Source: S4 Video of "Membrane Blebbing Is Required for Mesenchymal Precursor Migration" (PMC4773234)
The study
The authors isolate mesenchymal precursors from explants of adult mouse (C57BL6) adipose tissue, heart ventricle and skeletal muscle, and examine how these cells move in vitro and what kinds of protrusion they form at their edges, such as lamellipodia or blebs.

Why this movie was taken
It is the adipose member of a set of three long-term live recordings, one for each tissue of origin. The cells are untreated adipose-derived precursors, filmed 24 h after seeding on a surface without any coating. The image is grey-scale transmitted light (phase contrast according to the methods heading), 20x, on a Nikon Eclipse Ti inverted microscope; there is no fluorescent marker. It is a single field with black bars at the sides. One image was taken every 5 min for 2 h, and each is shown for about 0.4 s, so many movie frames are repeats or near-repeats. No clock or scale bar is visible in the first and last frames.

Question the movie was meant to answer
How do the shape, edges and position of individual adipose precursors change over 2 h, and what protrusions, if any, do they form and where?

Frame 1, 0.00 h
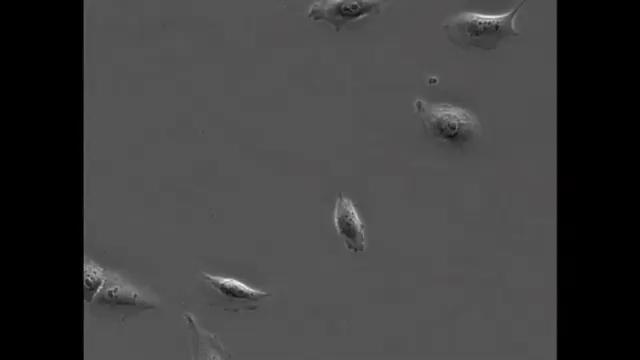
These are mesenchymal precursors that have migrated out of mouse fat, now attached as scattered single cells to an uncoated surface, probably held by proteins adsorbed from the medium or laid down by the cells. Such cells usually crawl by polymerising branched actin behind the front membrane to push out a flat lamellipodium, gripping through integrin adhesions, and contracting with myosin II to release the rear. The alternative is blebbing, in which pressure balloons the membrane off its cortex as a round bulge. Two hours of filming should show which they use, and whether it carries them anywhere.

After 24 h all the cells have adhered, but their shapes differ. The upper right cell looks polarised, with a thin skirt on one side and, opposite, a taut concave edge ending in a long tether, as expected where contractile tension pulls between anchored points. The cell below it is broadly spread around its nucleus, with one short knobbed process. The lower spindle cell is thicker and phase-bright, but dark streaks beside it may be the ruffled rim of a lamella too thin to see. The central cell has a lumpy end, either ruffles or small blebs. At the left edge, two cells appear to touch. Obvious large blebs are absent, and direction of travel cannot yet be read.

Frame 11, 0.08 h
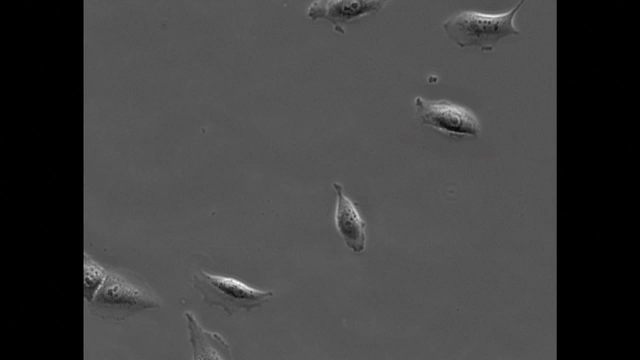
The cells are remodelling their edges within a single 5 min step while their bodies stay almost in place, so protrusion and retraction are running ahead of net movement. The central cell has pushed its upper tip out by about a seventh of its length, into a narrow process ending in a small knob, while the knobs at its opposite, lumpy end have merged into a darker rim. Actin assembly at the tip probably drives this, with the knob a tiny ruffling lamellipodium or a small bleb.

The spread cell below the upper right one has done the reverse: its broad lower margin has drawn in to a thick, high-contrast ridge, as expected if adhesions there let go and myosin II contracted the edge, or if the lamella folded back as a ruffle.

The lower spindle cell now shows a thin, ragged-edged sheet along its lower side, supporting the earlier guess of a lamella, though the sharper image accounts for some of this. No large round blebs appear.

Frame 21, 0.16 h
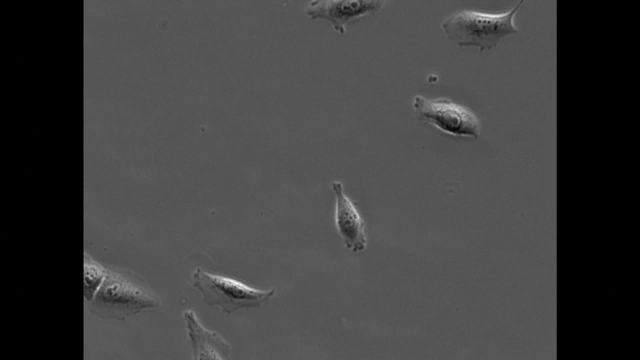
The cells keep turning over their edges without moving their bodies, and small rounded protrusions now cluster at the ends of several of them. The central cell's lower end has separated again into distinct dark round knobs, while its upper tip has widened into a blunt pad. The spread cell below the upper right one carries two or three beads on its short process, and the top cell's process now ends in similar beads. Their roundness and clustering make small blebs more plausible than I allowed earlier. In a companion recording of adipose precursors taken every 5 s, similar dark knobs rise within one interval and sink within about 10 to 20 s, and blebs in general retract within a couple of minutes (PMC4632591), so a bleb here would form and vanish between images. Tightly folded ruffles could look the same.

Flat edges coexist with them. The lower spindle cell keeps its ragged lamella, now with a better-defined upper left corner. The upper right cell has replaced a short dark flap with a longer dark fold along its lower rim, probably a ruffle, ending in short points. The spread cell's lower margin has become smooth and concave, suggesting continued contraction between anchored ends.

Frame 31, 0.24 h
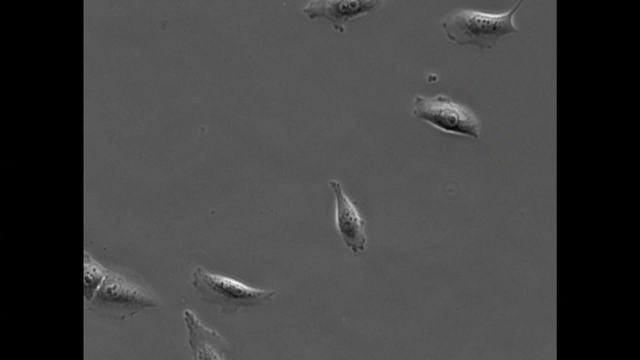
The cells are still exchanging one protrusion for another at the same ends, with their nuclei nearly stationary. In the spread cell below the upper right one, the paired beads have gone and the narrow process has broadened into a blunt, angular end, with one small bead left at its lower corner. Its lower margin has straightened into a taut line running to a sharper opposite corner, as expected if the cortex is under myosin tension between two anchored ends. A dark ridge on its upper margin has thickened, probably a ruffle. Beads lost within 5 min fit short-lived blebs, but ruffles also fold and flatten this fast.

The upper right cell has a new dark fold at the outer side of its skirt, while the points along the lower rim have smoothed, so ruffling has shifted along one lamella. The central cell's upper tip has lengthened slightly and ends in tiny knobs; its lower end stays knobbed. The lower spindle cell's lamella looks fainter, perhaps only from focus.

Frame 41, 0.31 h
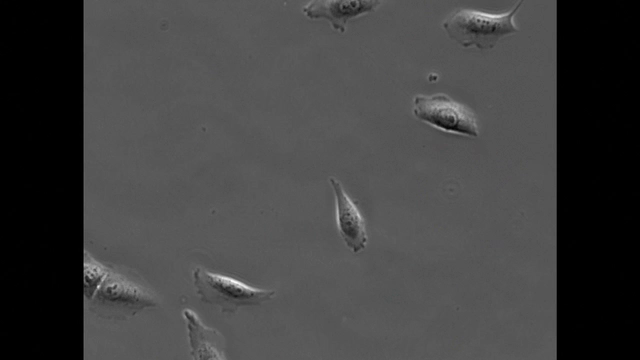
The cells are now replacing several of their beaded edges with smoother ones, again with almost no displacement of their nuclei. The central cell's upper process has lost its terminal knobs and narrowed to a plain point of about the same length, so the knobs were short-lived protrusions on an extension that outlasts them. That suits small blebs being retracted by a rebuilt cortex, or tiny ruffles flattening; 5 min steps cannot separate them. Its lower end keeps smaller, serrated knobs.

Flat protrusion looks clearer elsewhere. The spread cell's blunt end has become broader and squarer with a dark rim, and the ridge on its upper margin has spread into a low, smooth edge, supporting a ruffle that unfolded rather than a bleb. The lower spindle cell's lamella is distinct again, so its earlier fading was probably focus. In the upper right cell, the outer fold has subsided while dark scallops have returned along the lower rim, suggesting that activity shifts around one lamella without yet pulling the body forward.

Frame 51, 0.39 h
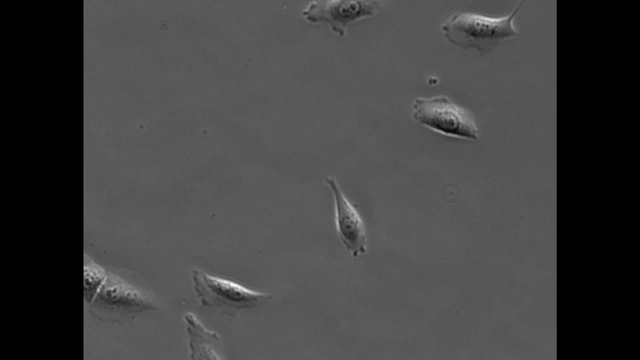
The cells are still reshaping their margins in place: the slight shared downward shift also carries the debris, so it is stage drift, not migration. The lower spindle cell gives the first hint of polarity. Its lamella now has a continuous dark rim around the blunt end, with a sharper lower corner, while its opposite tail has shortened slightly. Actin-driven spreading at one end and myosin-driven retraction at the other would produce this, but a single step cannot establish a direction of travel.

The bottom cell's rounded sheet has become notched and dark-edged between its tip and a side corner, probably by partial retraction or ruffling. In the upper right cell, the scallops have flattened into a pale lamella, while the dark spot at its outer corner, opposite the tether, has swollen into a small round knob, either a bleb or a compact ruffle.

The central cell's upper process has bent outward slightly and regained a tiny knob. Its serrated lower end now carries a few distinct round knobs, compatible with small blebs, though compact ruffles remain possible.

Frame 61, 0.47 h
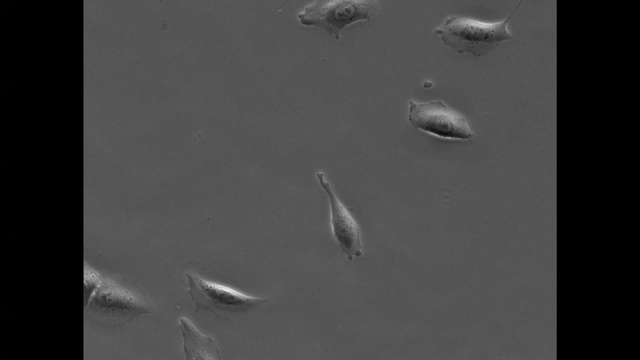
The central cell is extending again along its existing axis. Allowing for stage drift, its upper process has lengthened by roughly an eighth of the cell's length, while its nucleus-containing body and lower end stay put. The process now ends in a small, split pad, which favours actin-driven extension with new grip at the tip over a bleb. Two distinct round knobs persist at the lower end, still compatible with small blebs, so the two ends may be using different protrusions.

The upper right cell has drawn its outer corner out into a short point that carries the knob, the start of a second, smaller process.

Elsewhere, edges have become smoother and more drawn in between corners. The top cell has lost most of its beads, leaving a blunt end and a short point, and the spread cell's squared end has become concave. This suggests ruffles or blebs subsiding under myosin tension, although a focus change also softens the nuclei and may hide some relief.

The lower spindle cell's thick rim has thinned to a scalloped sheet without net advance, and its tail moved only with the drift, weakening the earlier hint of polarity.

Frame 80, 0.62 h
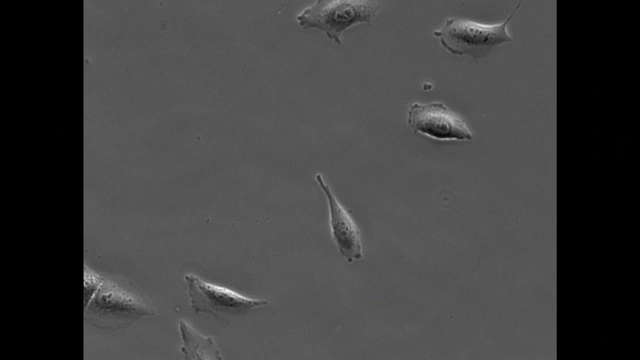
The cells reshape their margins in one step and keep their bodies where they were, once the shared downward drift is discounted. The upper right cell's lower lamella has lost its points, and a long dark fold now curves along its outer half, most likely a ruffle where actin lifted the membrane that failed to grip. Just above the fold, the short outer process keeps its terminal knob, so a folded sheet and a rounded tip stand side by side in one cell. The spread cell's concave end has rounded outward with a dark, scalloped rim, so its earlier drawing-in was reversible.

The central cell's split tip has collapsed to one blunt knob, while its process keeps its length, weakening my suggestion of new grip by that pad. Both knobs at its lower end persist, or have re-formed there; no single bleb should last 5 min, so these are repeated blebs at the same spots or steadier compact ruffles.

Beads now stud the lower spindle cell's upper corner and lamella rim, and the bottom cell's sides. Sharper focus probably exaggerates them, and also reveals the left cell's broad, thin lamella, so other flat sheets may have gone unseen.

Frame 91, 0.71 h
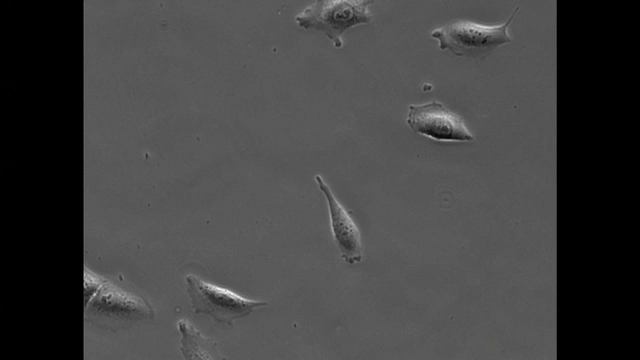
The cells go on swapping edge protrusions around nearly stationary nuclei. In the upper right cell, the long fold broke up first and was then drawn into a compact lobe with a concave margin beside it, while a pale lamella remains along the lower side. A lifted ruffle that failed to grip and was pulled back by the contractile cortex would do this, supporting the ruffle reading of that fold. The knob on the outer process was there before the fold, grew larger as it broke up and now stands beside the new lobe, so the two have separate origins.

The spread cell's side rim first gathered several beads, then became smoother as a thin fold spanned its upper margin. Beads along a flat sheet's edge probably mark small ruffles, though brief blebs are possible. Rounded ends have appeared on the top cell's lower process and the bottom cell's tip; these are more bleb-like, but a thickened, retracting tip could look the same.

The central cell's paired lower knobs have given way to a finer, lumpy fringe, so they were not stable structures. The lower spindle cell's lamella now shows small points toward the tail, without clear body advance.

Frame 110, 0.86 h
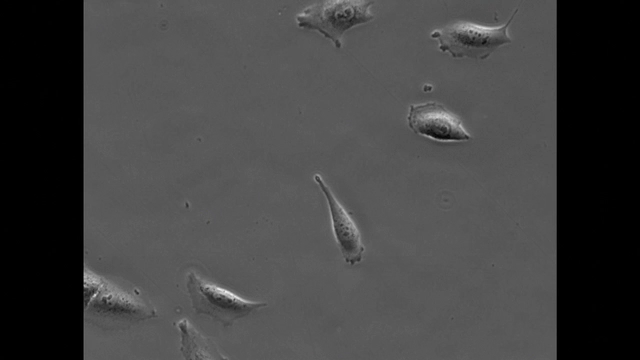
The cells have redistributed their protrusions again in one step, with their nuclei still in place. The upper right cell has rebuilt its lower side: the pale lamella now has a dark, scalloped rim, so actin-driven ruffling has returned to an edge that was quiet. Its outer process still ends in a round knob, now on a clearer neck, with a second knob at the corner below. The outer knob is at least half an hour old as a site, far longer than one bleb lasts, so it is either blebbing repeatedly at the same tip or a lasting swelling; the lower knob may be the remnant of the retracted fold.

The top cell's rounded process has shrunk to a narrower dark tip, so that swelling was short-lived. The fine straight line running from it toward the spread cell continues beyond that cell and matches other fixed lines on the dish, so it is a scratch in the plastic and not a retraction fibre.

The central cell's fringe has separated into distinct small knobs, one now on its flank, and its upper tip is a smooth round bulb; both remain bleb candidates. The lower spindle and bottom cells have smoother lamellae, and the left cell's rounded end has sharpened into a small dark corner, probably a local grip point.

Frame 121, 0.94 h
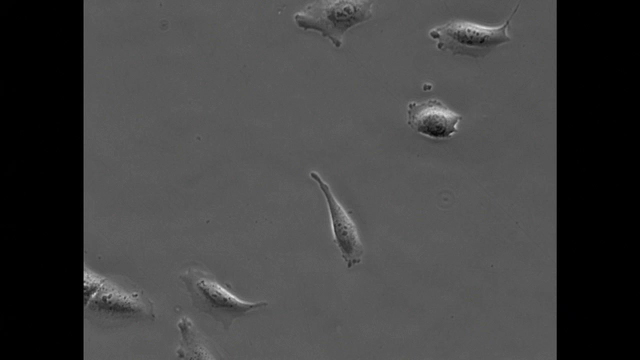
The spread cell has let go of its pointed corner, the clearest detachment so far. That corner snapped in within one 5 min step, leaving the cell shorter and rounder with a beaded end and a scalloped margin; by the next image this margin had tightened into bright concave arcs between new points. Lost adhesion under myosin tension, then partial re-anchoring, would explain this. The nucleus has shifted slightly toward the opposite, ruffled rim, more than the drift, so this may be rear release in a crawling cell, but the rim has barely advanced. A round bulge appeared beside the collapsed corner and was gone one step later, a good candidate for a pressure-driven bleb, though a folded remnant is possible.

The central cell's terminal bulb vanished before its process lengthened slightly and bent outward. The upper right cell's scalloped rim persisted briefly, then flattened into a pale lamella as knobs gathered at its outer end.

The lower spindle cell has begun to move. Its lamella has spread outward at its blunt end, and its nucleus has followed by about 7% of the cell's length in two steps, after advancing only about a tenth in all the steps before. The tail tip has not moved, so the body is being pulled forward over a rear that still grips.

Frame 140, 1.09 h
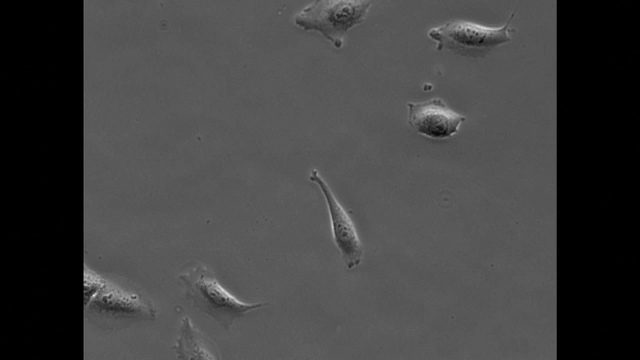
The cells rearranged their edges in one step and then held still, with most of their nuclei essentially in place. The spread cell's formerly beaded rim, opposite the collapsed corner, has drawn into a smooth concave side between two corners, while the collapsed side has pushed out a small knobbed point. Renewed protrusion where it let go, and tension at the supposed front, weaken my suggestion of rear release in a crawling cell; it looks more like local release and re-anchoring.

The central cell has replaced its blunt tip with a slightly longer, forked one, and the swelling along its process has smoothed out. The fork suggests actin-driven probing, whereas the two dark knobs left at its lower end could be blebs or compact ruffles.

The bottom cell's knobbed tip has become a point with serrated sides, probably small ruffles or retraction fibres. The upper right cell's tether has thinned to a fine thread with a bead part-way along it, as expected when a stretched process loses its cytoplasm, but it still runs out of the field, so shortening cannot be judged.

The lower spindle cell keeps advancing: its lamella is patchier at the blunt end, with a faint outer rim, and its nucleus and thick rear have again shifted that way while the tail tip stays fixed.

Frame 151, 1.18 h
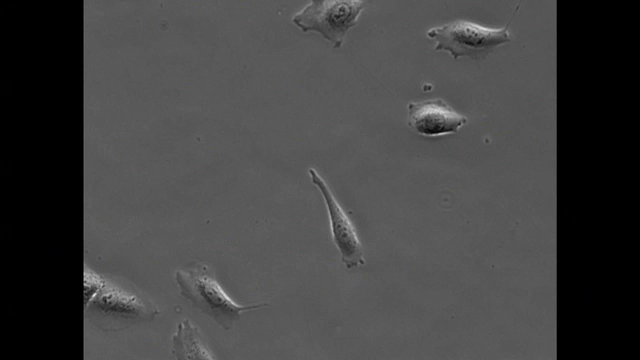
The lower spindle cell now gives the best evidence so far of polarised movement. Its lamella has spread outward at the blunt end with a clearer, smooth rim, while the thick rear of its body has drawn in, and in about 25 min its nucleus has moved roughly a seventh of the cell's length that way. The tail tip stays put, leaving a longer, thinner tail, as expected if actin extends the front and myosin pulls the body forward before the rear lets go. Sharper focus may exaggerate the lamella's gain.

The upper right cell first formed a rounded bulge on its lower margin, which then gave way to a dark-edged sheet with points. That sequence favours ruffling or lamellar spreading, although a bleb could have come and gone before the sheet spread. Its tether has faded further to a barely visible thread with a bead far along it, so it can now hold little of the cell's tension.

The spread cell has extended its re-formed corner and tightened its lower margin, supporting re-anchoring under tension. The central cell's fork has collapsed to one point, while its lower end has splayed into several small knobs.

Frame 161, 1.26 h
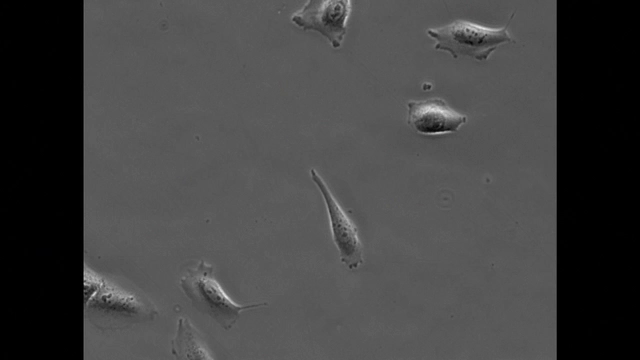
The top cell has released one side, a second abrupt detachment after the spread cell's. Its margin toward the upper right cell collapsed within one step into a taut, bright edge, and the nucleus moved slightly away from it, more than the small shared drift. Lost adhesion under myosin tension would do this. The cell's two other visible corners stayed put and became thicker and knobbed, so this is a local release and not yet travel.

The lower spindle cell has drawn in the outer corner of its blunt end while pushing a new pointed lobe from the adjacent side; its nucleus and tail barely moved. Protrusion has been redirected, which weakens my reading of steady polarised movement.

The upper right cell's lower sheet has split into dark-rimmed lobes separated by a concave arc, consistent with ruffling between anchored points. The central cell has lost a side knob at its lower end and its upper tip has slimmed, and the bottom cell's several points have reduced to one. No large round blebs appear.

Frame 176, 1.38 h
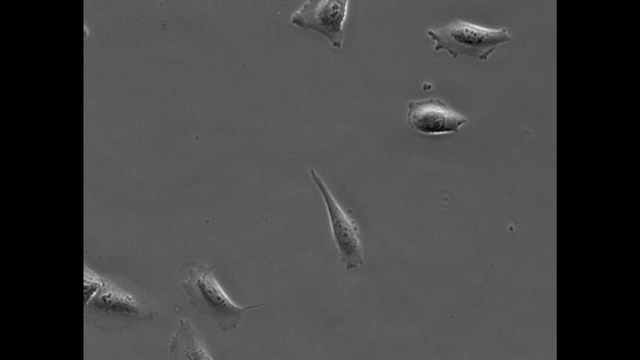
The upper right cell has lost the last of its long tether, leaving a blunt, knobbed corner while its nucleus stays put. The tether had already thinned to a faint, beaded thread over the previous half hour, so this is the end of a gradual drain and not the snap of a loaded cable; either its distal grip failed or the thread broke. That explains why the body did not spring away. Defocus is less likely, because the lower spindle cell's equally thin tail remains visible.

The lower spindle cell has replaced its pointed lobe with a broad, faint sheet, its thick body now reaching further into that end. The nucleus and tail tip have barely moved, so this step is redistributed spreading.

The central cell's round lower knobs flattened into a squarer, scalloped edge in the same step, favouring ruffles on a small lamella, although blebs could also have retracted. Its upper tip narrowed, and small beads now line one flank, which had been smooth, so protrusion is starting on a new side. The top cell's corners have smoothed and its lower margin tightened, suggesting re-anchoring under tension after its release.

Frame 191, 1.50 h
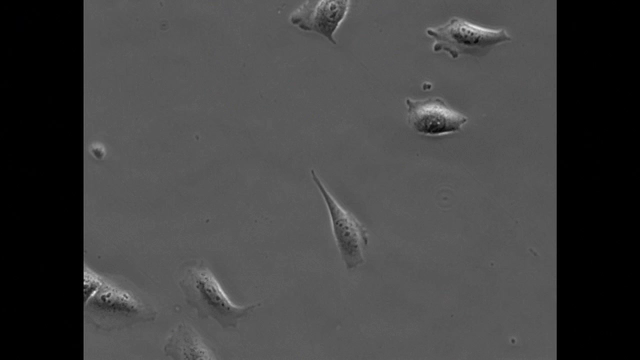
The central cell has opened a new protrusive side, the first clear lamella along its flank. Beads there gave way to a faint spreading sheet, which then broadened behind a dark, lumpy rim, pointing to actin-driven spreading with ruffles. A round knob beside the early sheet lay exactly where a fixed speck of debris had sat, and both were gone from view in the next image, so it may be the advancing edge touching or covering that speck; a brief bleb is also possible. The lower end has become smoother and fainter while the nucleus stays put, so protrusion has been redirected rather than the cell moved.

The upper right cell combines both forms. Its lower points have become swollen, rounded lobes at the outer end, either folded ruffles or blebs, while a pale lamella replaces the inner point. The top cell's outer corner has swollen similarly, as its lower one has been drawn into a fine thread whose tip still holds its place. The bottom cell's pointed tip has broadened into a rounded sheet, and the lower spindle cell's tail has shortened slightly and widened at its base.

The round body entering at the left travels with a loose particle, so the medium probably carries it; it is not crawling.

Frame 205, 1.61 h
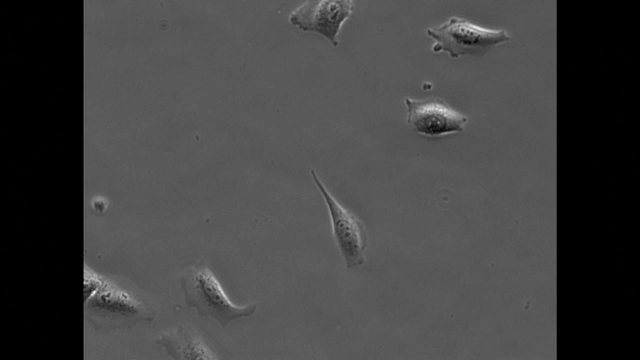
The lower spindle cell has turned its tail into a protrusive end, all in one 5 min step. The thin, pointed tip and its trailing thread have given way to a broad, blunt foot with a smooth rim, while the nucleus and opposite lamella barely move. Actin-driven spreading after the tip drew back slightly would do this, and it weakens my reading of that end as a passive rear: the cell now spreads at both ends, which would hinder directed travel.

The central cell's flank sheet has lost its dark, lumpy rim and become pale and smooth, supporting ruffles that flattened into a lamella. The bottom cell has pushed a ragged sheet with a pointed corner out to one side.

The upper right cell keeps both swollen lobes in the same places, the outer one now rounder and set off by a halo, below its long-lived outer process. Lobes that hold their sites from image to image are either blebs re-forming at fixed corners or lasting swellings over anchored points. The top cell's lower corner has regained a small knob, and its tight side has relaxed outward slightly.

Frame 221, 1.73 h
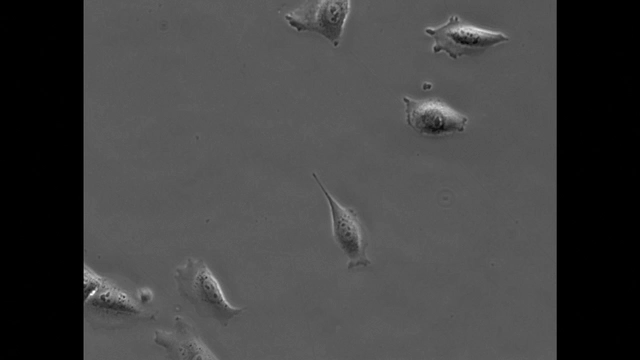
The lower spindle cell has reversed its change at the tail: the broad foot drew back to a short, tapered point within one step. It probably never gripped firmly, so myosin-driven contraction could retract it, and my claim that this cell spreads at both ends held only briefly. Its opposite lamella then gained a ragged, dark, notched rim reaching slightly further out, and the nucleus shifted slightly the same way, a renewed but still weak sign of polarity.

The central cell's squared lower end flared to one side and then opened into a fan with a dark rim. This favours a ruffling lamellipodium over blebs, while its upper process thinned and drew in slightly, with the nucleus almost in place.

The upper right cell keeps the round knobs on its outer process and lower corner, and small knobs have gathered on its opposite margin, ending as a pair of short prongs. The top cell's outer corner extended with a lumpy, ruffled rim. The spread cell's taut lower edge has softened, its outer corner has lengthened into a short knob-tipped process, and small beads roughen both ends.

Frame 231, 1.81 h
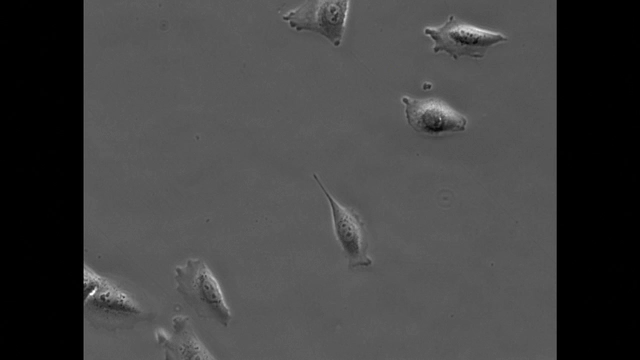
The lower spindle cell has let go of its outer tail corner, another abrupt release within one 5 min step. The tapered point and trailing thread are gone and the concave edge beside them has straightened, while the neighbouring lower corner stays put and now forms a narrow end. Failed adhesion under myosin tension would do this. The opposite lamella has a more deeply notched, darker rim, but the nucleus has hardly moved beyond the drift, so this is only a possible first half of rear release.

The spread cell's pointed corner has swollen into a round knob, a fair bleb candidate, while its other end has smoothed between beads and keeps one dark bead at its lower corner. The upper right cell has spread a dark-rimmed sheet along its lower side toward the tapered end, more consistent with lamellar ruffling, while the knobs at its outer end hold their places. The central cell's fan has drawn into one thick corner, and the bottom cell's tip has become lobed. The bright body now at its side corner is probably the same drifting one, not a new bleb.

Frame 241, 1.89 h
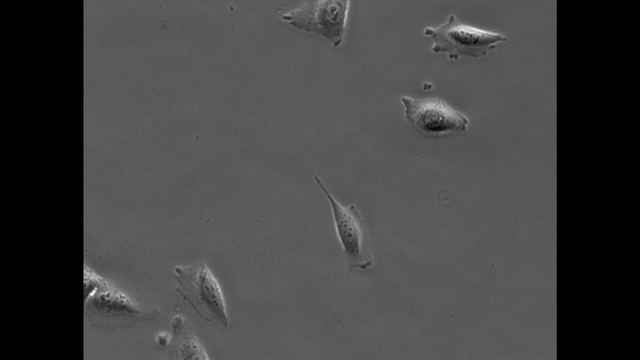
The cells have swapped edge protrusions again in a single step, without clear body movement. The lower spindle cell's notched lamella has lost its upper lobe and smoothed, while a dark, finely serrated rim now borders its lower side. Its narrow end has tapered to a smooth point and its nucleus has not followed the lamella, so the last release has not yet become rear-release crawling. Sharper focus makes that thin lower rim easier to see.

The spread cell's round knob has become a short point, compatible with a bleb retracting, although a compact ruffle could unfold likewise. The upper right cell's lower sheet has broken into small knobs, probably ruffles as the edge loses grip between anchored points. The central cell's upper process has shortened slightly, a small knob has appeared on its flank, and its thick lower corner has thinned into a wavy, ruffled rim.

The bottom cell's tip has narrowed to one rounded knob. The round body beside it now stands apart, supporting a separate particle rather than a bleb.

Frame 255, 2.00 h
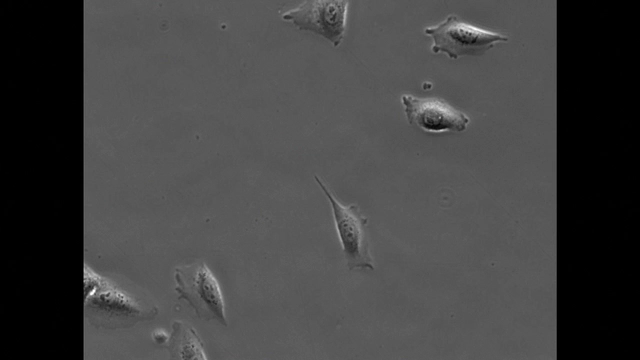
The cells end the recording as they began, exchanging edge protrusions in a single step around nearly stationary nuclei. The spread cell's short point has split into a cluster of small round knobs while its lower margin has tightened into a bright edge. Rising myosin tension could both draw that margin in and drive small blebs at the corner, though compact ruffles would look similar.

The upper right cell's upper process has shrunk into a low corner, and the knobs along the inner part of its lower edge have smoothed into a wavy margin and pale lamella, favouring ruffles there; the knobs at its outer end stay. The central cell's thick lower corner has thinned to a point, and a new dark knob stands out on its flank. The bottom cell's terminal knob has gone, leaving a rounded sheet, compatible with bleb retraction or respreading.

The lower spindle cell's lamella now has a lobed, dark rim, and its body has hardly moved in this step. Over the recording, though, its nucleus has advanced by more than a quarter of its starting length toward the lamella and its tail has let go, so it has crawled slowly. Overall, lamellae with ruffles and small round knobs coexist, and the knobs are brief at some sites but recur for an hour or more at others.

